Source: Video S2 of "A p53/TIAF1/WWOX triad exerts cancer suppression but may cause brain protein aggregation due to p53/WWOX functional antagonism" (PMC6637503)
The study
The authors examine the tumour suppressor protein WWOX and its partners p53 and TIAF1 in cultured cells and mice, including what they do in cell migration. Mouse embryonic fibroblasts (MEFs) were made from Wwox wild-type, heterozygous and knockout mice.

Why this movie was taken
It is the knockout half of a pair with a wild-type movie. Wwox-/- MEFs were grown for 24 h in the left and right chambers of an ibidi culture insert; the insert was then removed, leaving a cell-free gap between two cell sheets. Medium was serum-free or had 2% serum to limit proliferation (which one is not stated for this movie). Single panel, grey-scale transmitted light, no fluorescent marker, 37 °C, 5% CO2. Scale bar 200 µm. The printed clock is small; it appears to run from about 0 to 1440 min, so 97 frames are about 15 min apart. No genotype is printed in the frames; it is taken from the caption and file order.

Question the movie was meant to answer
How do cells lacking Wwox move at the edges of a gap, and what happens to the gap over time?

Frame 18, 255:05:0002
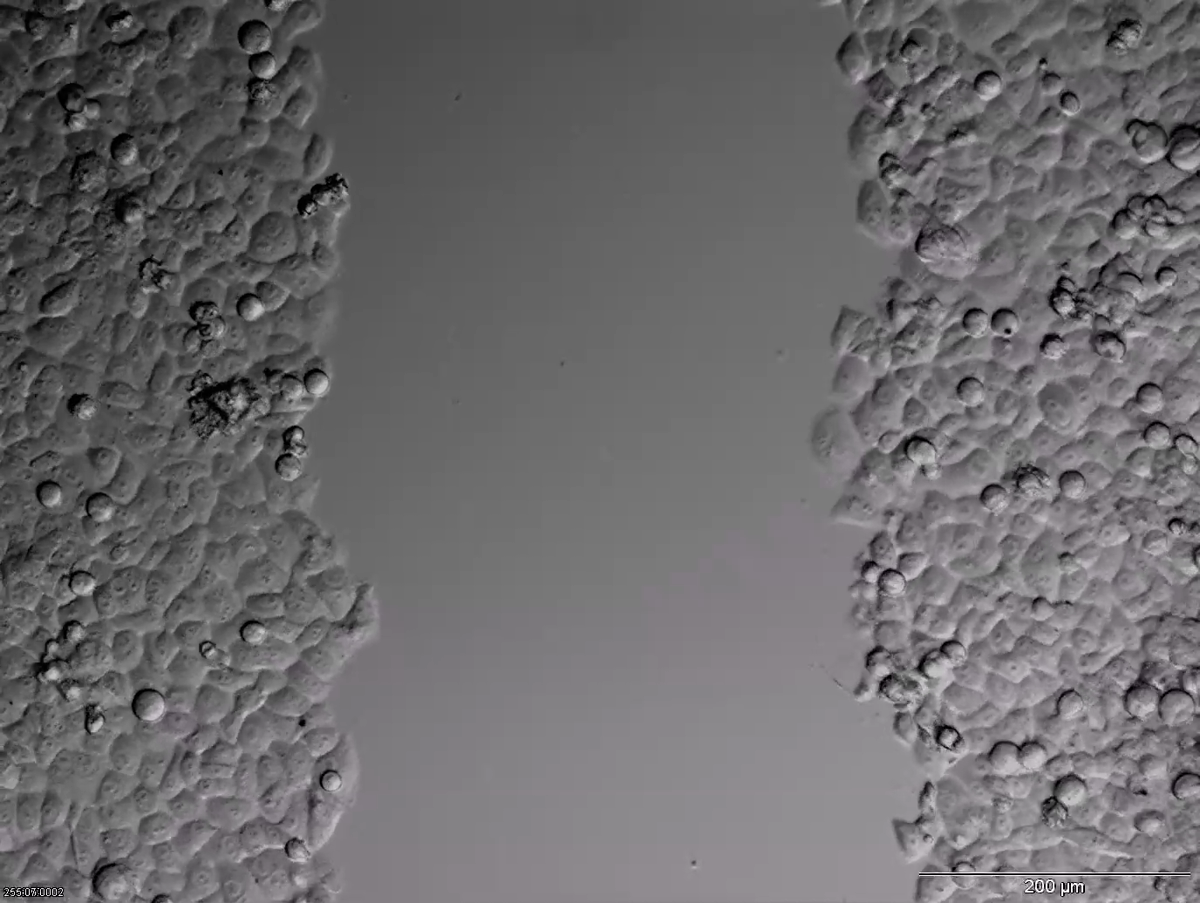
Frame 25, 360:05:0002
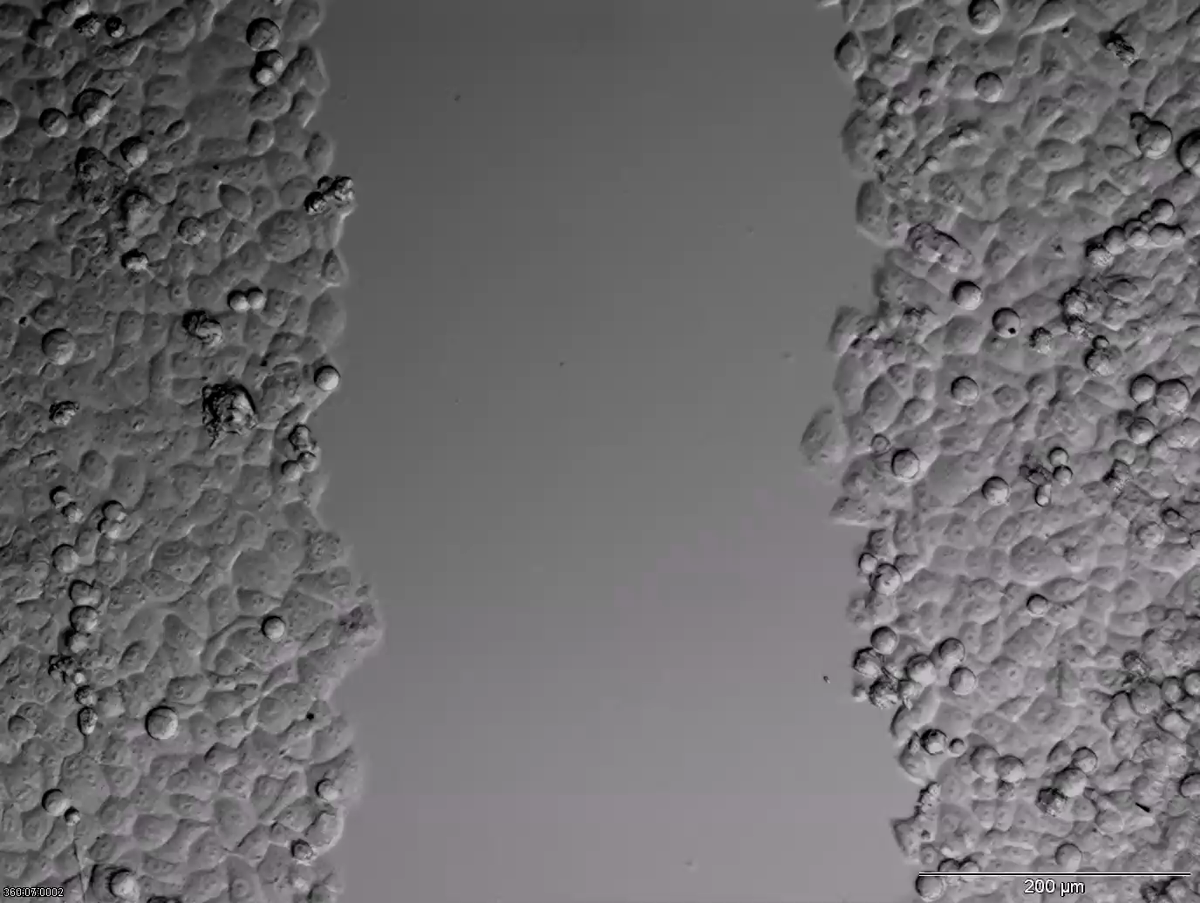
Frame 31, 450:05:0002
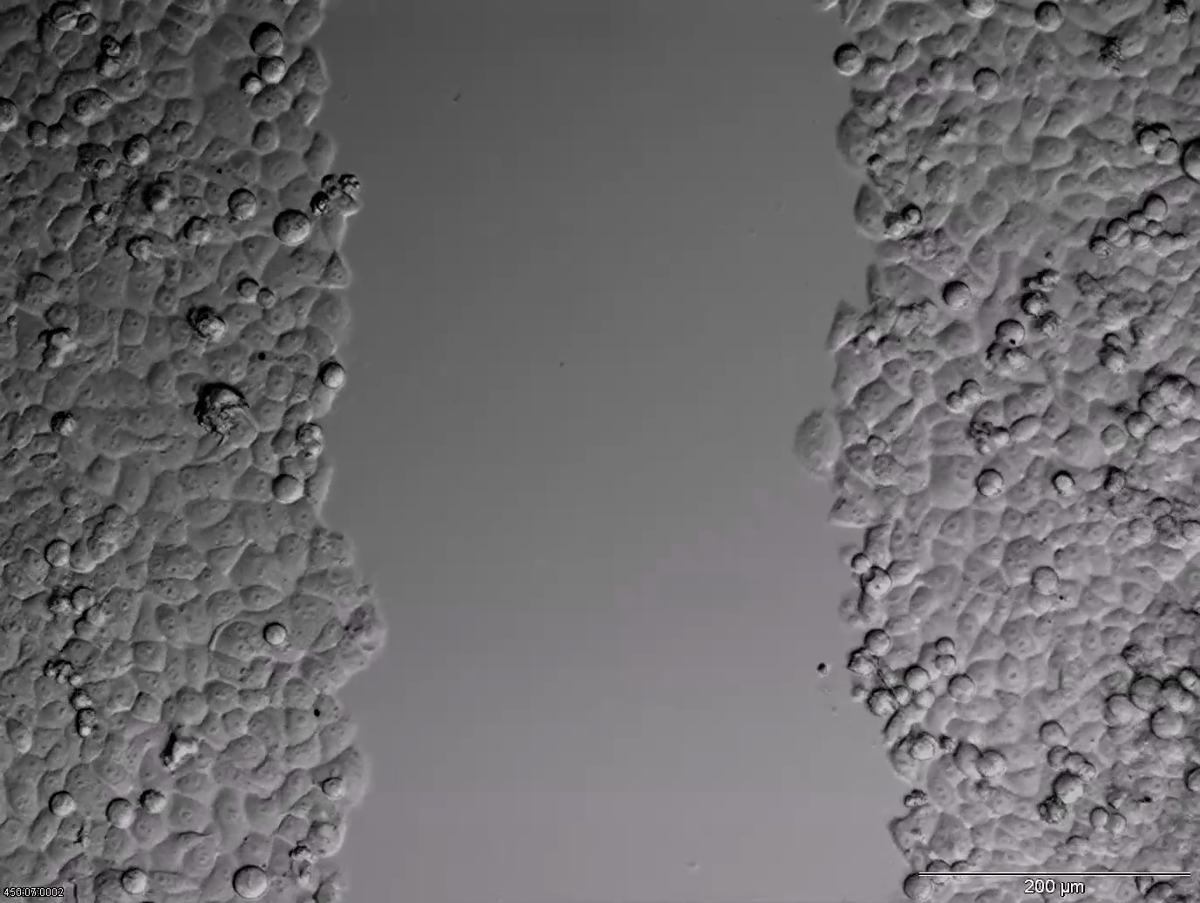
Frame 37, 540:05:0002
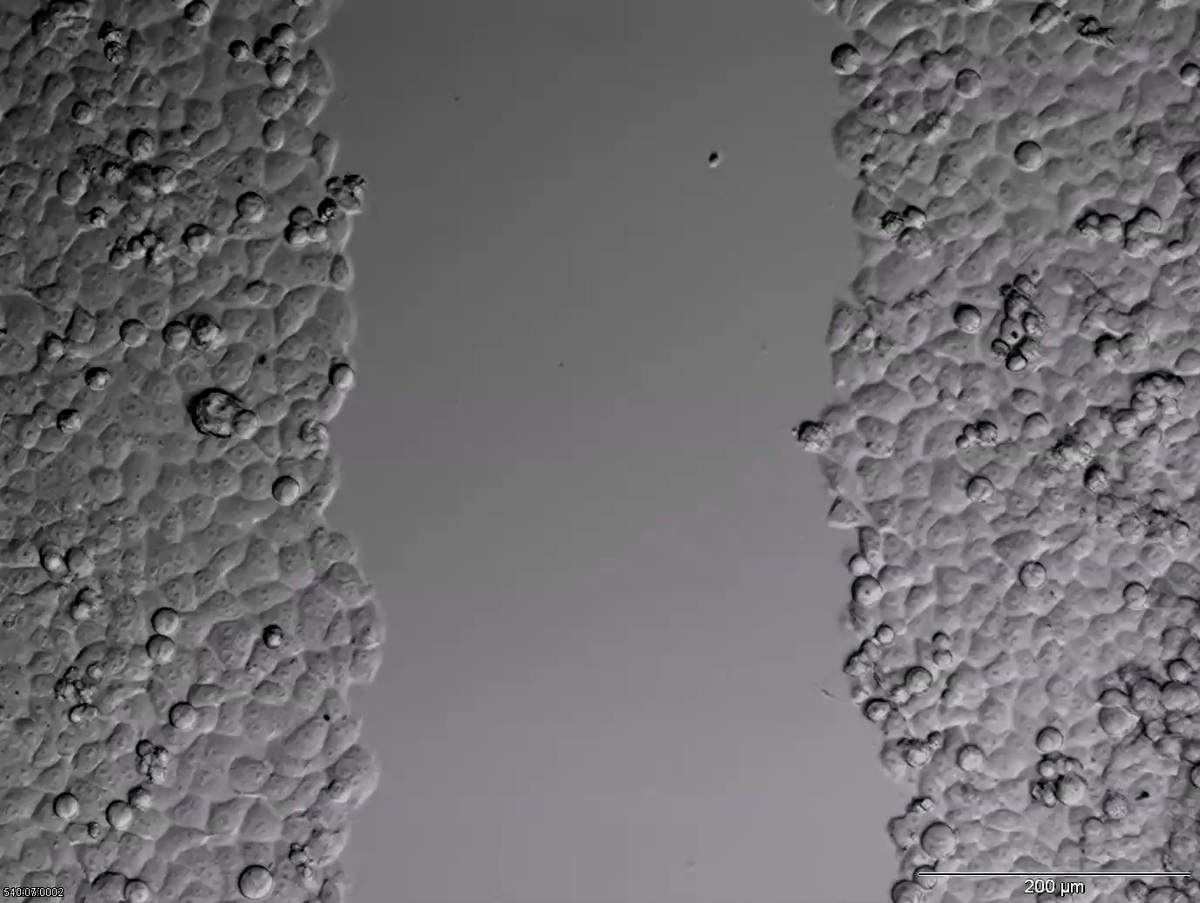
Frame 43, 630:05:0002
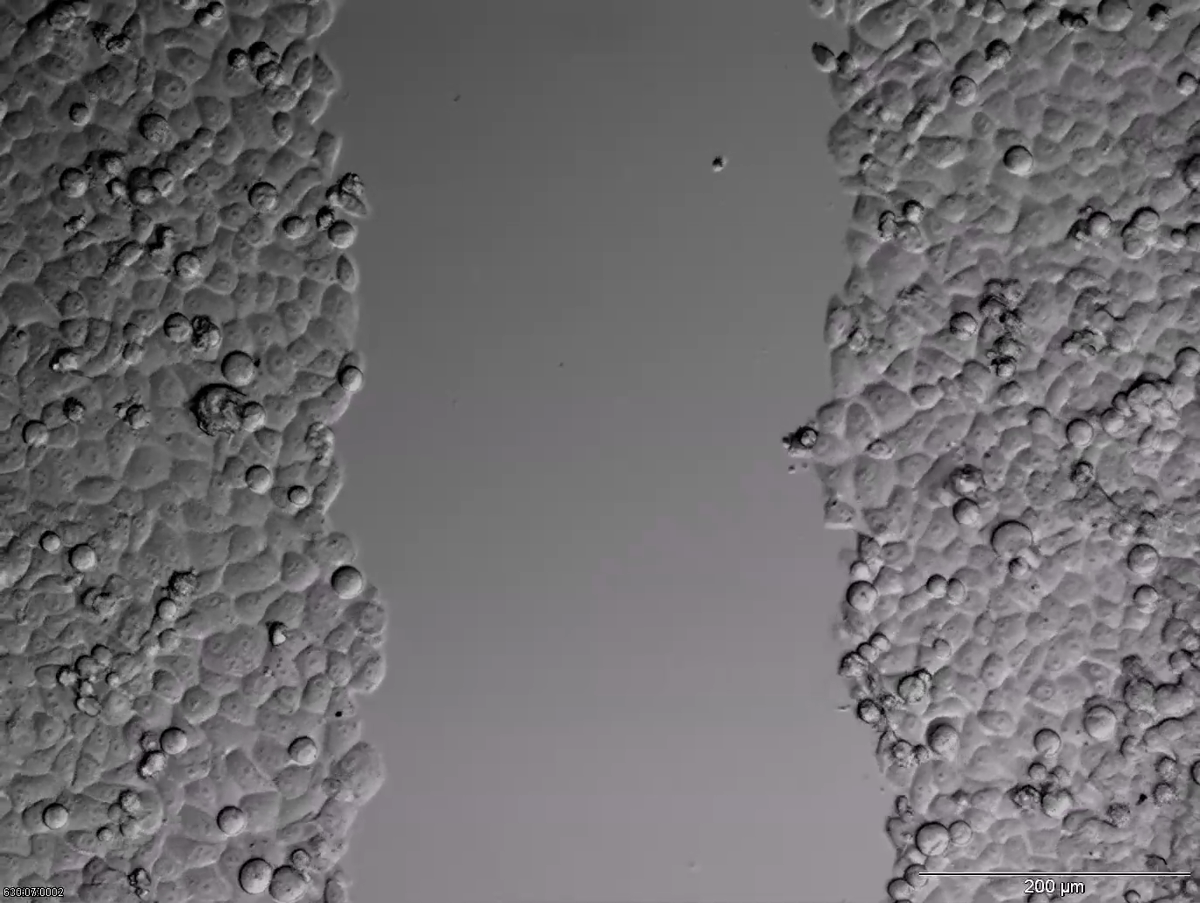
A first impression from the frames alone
The cells that get furthest into the gap tend to round up or die, so each front loses its leaders. Seen: the broad ragged-front leader protrudes for hours, then is a blebbed body by frame 37. Left-edge cells become a dark cluster near frame 62. The foremost left cell and the left spindle cell are both spheres by frame 95. Bodies lying ahead of living margins are mostly dead or round. Known: matrix grip and neighbour contact both supply survival signals. Inference: exposed cells of this genotype may have a higher hazard of rounding or death, which would cap front speed without a motility defect. Few cells are involved and interior cells round too, so selective attention could create the pattern.

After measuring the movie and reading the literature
Front cells round up, but so do others
About six of twenty knockout cells at the front rounded up or died within eight hours, but normal cells at the edge did so about as often (five of twenty-one) and no clear excess over cells deeper in the sheet could be measured.

What could not be settled comes first: without death or mitosis markers, identity rests on shape, scoring was unblinded, and a modest edge excess cannot be excluded.

Cells at the edge of a gap can round up to divide or round up to die, and the two look alike in transmitted light. The first reader saw the foremost Wwox-knockout cells doing this and proposed that exposure shortens their lives.

The individual events are real. A broad right-hand leader became a blebbed body between frames 36 and 37. A broad left cell became a sphere at 88 and the foremost left cell rounded at 93-94. The dark cluster near frame 62 is debris over living cells. Not all rounding is death: the upper right leader rounded at 28 and divided at 44.

The tendency is not demonstrated. About 6 of 20 flat leaders rounded or died within 8 h, against about 8 of 48 interior patches, an undercount (p=0.32). Automated counting gave 24 edge and 164 interior events, an edge-to-interior ratio of 0.72 (0.47-1.11), or 0.95 (0.62-1.45) with the empty margin left out. Checked by eye, about 16 of 24 edge and 25 of 48 interior events were genuine, which brings the ratio to about 0.9-1.2. Against my reading, the early half gave 1.36 (0.69-2.69), and the detector found only four of six leader events known by eye.

The wild-type movie shows the same. About 5 of 21 leaders round in equal windows (p=0.73 against knockout). Its foremost cell rounds at 93-94, stays spherical for about 14 h, then blebs. Corrected, its edge ratio is about 1.1-1.4, so any excess would not be special to the knockout.

Does losing leaders slow the front? Local fronts lagged at three of four sites, most clearly beside the cell that died at 37 (5 um against 33 um), but that patch began 41 um ahead, and shrinkage of the lost cell itself counts as lag. Where the leader divided, the front kept pace. The whole fronts kept advancing, though more slowly with time, and the knockout gap narrowed 111 um against about 41 um in wild type.

The source passages and Figs 1, 2, S1 and S3 describe faster, individual migration and roundish dividing cells, not leader loss. The nearest paper opened, PMC10613160, reports faster cycling with more apoptosis in late-passage knockout MEFs, without edge analysis.

My best explanation (about 70%) is rounding for division plus background death throughout the sheet, made conspicuous by the gap. One movie per genotype limits this to these two recordings.

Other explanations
(1) Edge cells of both genotypes round somewhat more often, mainly by dividing more where there is space. For: corrected wild-type ratio about 1.1-1.4, daughters seen at the wild-type edge. Against: intervals span 1. About 17%.
(2) Knockout leaders have a special extra hazard of death from lost matrix or neighbour survival signals. For: the frame-37 death, the giant sphere that fragments. Against: 6/20 against 5/21 in wild type; only about 2 of 16 true edge conversions blebbed at once. About 8%.
(3) Leader loss caps front speed. For: local fronts lagged in 3 of 4 leader-loss sites: 5.4 um against 32.5 um for the whole front (frames 37-97), 1.3 against 10.2 um, and -4.8 against 0.7 um over 7 frames. Against: 1 of 4, where the leader divided, kept pace (38.9 against 34.3 um). The first patch began 41 um ahead and the corpse stays in the mask; shrinkage of the lost cell itself counts as lag. Whole fronts kept advancing, though they slowed (left 3.3 to 1.5, right 2.7 to 1.7 um/h). Knockout gap narrowed 111 um in 23.5 h against about 41 um in wild type. Local stalling is plausible; no matched sites without leader loss were measured. As a cap on the whole front about 3%.
(4) Debris or loose bodies at the edge. This explains the left cluster and roughly 8 of 24 automated edge events, not the abrupt flat-to-round ones. About 2% as the full explanation.

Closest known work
PMC10613160 (opened, keyword passages), the nearest: late-passage Wwox-/- MEFs cycle faster with more apoptosis and genome instability. Same: cell type, division and death together. Differs: no wound edge or leader analysis; passage number of the cells in this movie was not established.
PMC8211909 (opened, keyword passages): wild-type and knockout MEFs facing each other; the wild-type cells die and knockout cells do not. Differs: mixed genotypes, no leader hazard in the passages read.
PMC6110746 (abstract opening only): how epithelial leaders emerge, not their death.
Left as new: nothing established; only an untested possibility of a modest edge excess.

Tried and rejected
- Refractile-contrast threshold as a count of round bodies: it marked cell borders in the dark left sheet; a sphere template was used instead.
- First parallel sphere detection returned nothing.
- First interior sampling gave only 1 and 4 cells, threshold too strict; redone with 24 per window.
- Raw detector rates as final: checked by eye and corrected, since only about 67% of edge and 52% of interior events were true.
- Edge band starting at 4 um: it includes empty margin, which lowers the edge rate; the 10-30 um band is reported too.
- Standing density of edge spheres as evidence of hazard: present from the start and in wild type.
- Not done: blinded scoring, per-row hazard by protrusion, interior sensitivity, matched local fronts without leader loss.

